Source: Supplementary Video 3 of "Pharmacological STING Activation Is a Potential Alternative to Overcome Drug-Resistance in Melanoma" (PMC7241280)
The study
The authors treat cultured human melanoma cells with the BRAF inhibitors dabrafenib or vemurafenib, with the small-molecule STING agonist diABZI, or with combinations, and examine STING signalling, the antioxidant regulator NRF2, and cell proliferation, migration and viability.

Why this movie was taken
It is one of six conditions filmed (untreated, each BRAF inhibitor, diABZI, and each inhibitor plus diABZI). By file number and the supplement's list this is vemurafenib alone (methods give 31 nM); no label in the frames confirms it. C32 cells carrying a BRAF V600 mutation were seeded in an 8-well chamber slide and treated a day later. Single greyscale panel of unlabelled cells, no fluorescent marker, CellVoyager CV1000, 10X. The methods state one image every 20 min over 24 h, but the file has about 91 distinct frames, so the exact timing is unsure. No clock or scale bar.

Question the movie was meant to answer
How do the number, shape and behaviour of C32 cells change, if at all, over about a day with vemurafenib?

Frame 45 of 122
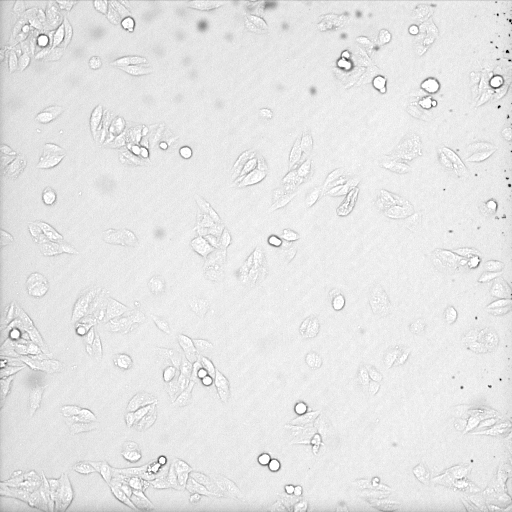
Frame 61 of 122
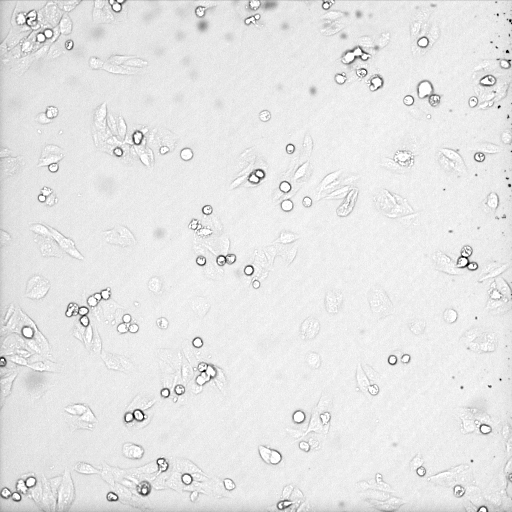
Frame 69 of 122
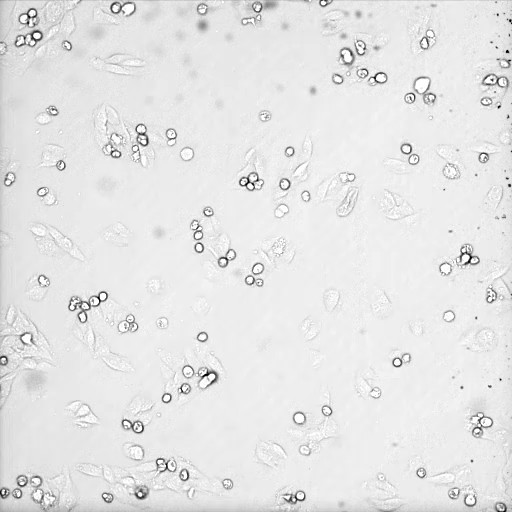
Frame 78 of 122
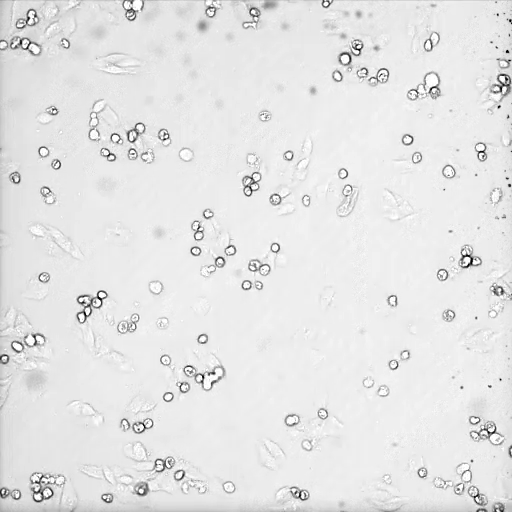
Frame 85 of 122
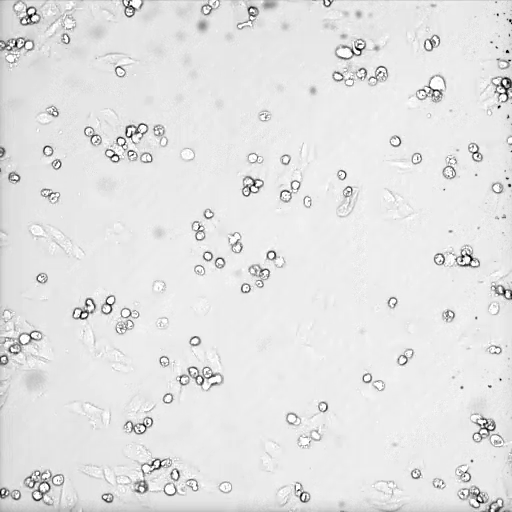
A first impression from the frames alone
A delayed, staggered death wave in a well that should hold only low-dose vemurafenib. Seen: cells spread and some divide normally for several hours, then spread cells retract, bleb and become persistent spheres until only a minority stays flat. Established: low-dose BRAF inhibition usually slows the cycle before it kills. According to the notes, dabrafenib alone, with the same target, does not reproduce the loss, while the dabrafenib plus diABZI film shows a similar wave. Inference: a vemurafenib effect outside BRAF, a dosing or well fault, or a file swapped with a combination condition are all possible. The lag before death points to a commitment process rather than immediate toxicity.

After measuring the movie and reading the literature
Delayed cell death in the vemurafenib-only well
In the one film labelled vemurafenib alone, melanoma cells first spread, then from about 7 to 10 hours many flat cells one after another bubble and shrink into lasting spheres, which was clear in 11 of 24 sampled rounding events against 1 of 32 in the untreated and dabrafenib-alone films; the cause is untested.

What cannot be tested here comes first: there is no death marker, replicate well, solvent control or dose record, so cause and mechanism stay open. My event scoring was also not blinded.

What is seen. In the film labelled vemurafenib alone, C32 cells respread by about 4 h and some divide. From about 7-8 h, flat cells bleb and shrink into small lasting spheres. Of 24 randomly sampled persistent roundings, 11 are clear cases, against 1 of 16 in the untreated film and 0 of 16 with dabrafenib (Fisher p=0.00015 for 11/24 against 1/32). The other 13 were unclear, already round, mitosis-like or a tracking error, so the 128 tracks are not a death count. Refractile area falls to 1.8% at 4 h and ends at 15.5%, against 4-6% in untreated and dabrafenib films. 'Wave' holds only in time: I found no gradient or local synchrony, with a test that misses moderate synchrony.

Timing. The files hold 72-73 large-change frames, which fits one image per 20 min for about 24 h. The extra small steps look like compression refreshes (inference).

Comparison. DF+diABZI shows the same form (about 9 of 16); diABZI alone shows it later, on fewer events (about 6 of 16). VF+diABZI, round from the start, gives 0 of 16 clear cases. That counts against simple reproduction of the vemurafenib effect. It also breaks a link I first drew between starting stress and later death: start against final area correlates (rho 0.94, n=6), but start against later rise is weaker (0.77, p=0.07).

Cause. Vemurafenib is supported as a contributor by the paper's MTS assay: about 68% viability, against 86% for dabrafenib. The scratch panel, marked as migrating rather than dead, points the other way. A swapped file is unlikely because Fig 4A matches, though an upstream mix-up would escape that check. The doses are given IC50 values, so the inhibitors need not be equivalent in cells. Papers I opened needed micromolar vemurafenib and 48-120 h, so a higher delivered dose is plausible. The lag alone does not show commitment.

In print. Figs 4A, 4B, 5A and S3a already show or plot the loss. The passages read credit dying cells to diABZI and leave this film's death unmentioned. The finding is real in one well, already displayed, and useful mainly as a caution when judging the combinations.

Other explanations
1. Higher delivered dose or non-equivalent dosing: 0.6 and 31 nM are 'given IC50' values, which I believe to be cell-free enzyme values. For: explains dabrafenib's silence without another target. Against: no dose data. Overdose about 25%; non-equivalence probable in any case.
2. Well handling or starting stress: V3 and V5 look contracted at frame 1 (refractile 4.9 and 6.4% against 2.1-2.4% in V1, V2, V4). Against: V6 is by far the most rounded at the start (16.5%) yet gives 0 of 16 clear new blebbing deaths, V4 starts low yet gives about 6 of 16, and V3 cells respread by 4 h. Start against final area gives rho=0.94 (n=6; 0.90 without V6), but against the rise above minimum only 0.77, p=0.07. Start state may itself be an acute drug effect. Main cause about 15%, contributor about 35%.
3. File or well swap: V3 resembles V5, and V6 does not show the form expected of more of the same drug. Against: Fig 4A's VF and DF+diABZI columns match V3 and V5 (by eye), and MTS gives VF its own effect. A mix-up upstream of both file and figure is not excluded. About 10%.
4. Vemurafenib target outside BRAF, or dabrafenib protecting through RIPK3 as the authors suggest: no target data; melanomas often lack RIPK3 (abstract only). About 8%.
5. Mitotic rounding, focus or light damage: mitotic rounding supplies some V3 tracks (11, 15-17) but not the 11 clear deaths; V1 and V2, presumably imaged alike, stay healthy. About 3% as main cause.

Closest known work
Nearest: PMC7241280 (source, opened): same well; shows and plots the loss, does not time or discuss it. PMC4350346 (passages read): vemurafenib drives apoptosis in four BRAF V600E lines at 1 and 5 uM, scored at 120 h; not C32, that assay is not time-lapse. PMC5386497 (passages read): vemurafenib alone gives 27% apoptosis in Mel-HO and <5% in Mel-2a at 48 h, 9% in A-375 in one assay, at micromolar doses; partly caspase dependent. PMC3814616 and PMC4650439: abstracts only. Left as new: only the timing and single-cell form of death in one well, at a stated dose well below those papers; none of my searches returned C32 death within 24 h at 31 nM.

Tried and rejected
Withdrawn from my first draft: that the three wells that die are the three most rounded at the start; V6 contradicts it. Also withdrawn: V6 as a repeat, and track totals as death counts. Ring-template detector missed about half of visible spheres; its first version returned nothing. Spatial wave and local-synchrony tests showed no signal, with limited power. The foreground-area proxy for density was too noisy to use. Simple dark-ring area agreed with the final area measure.

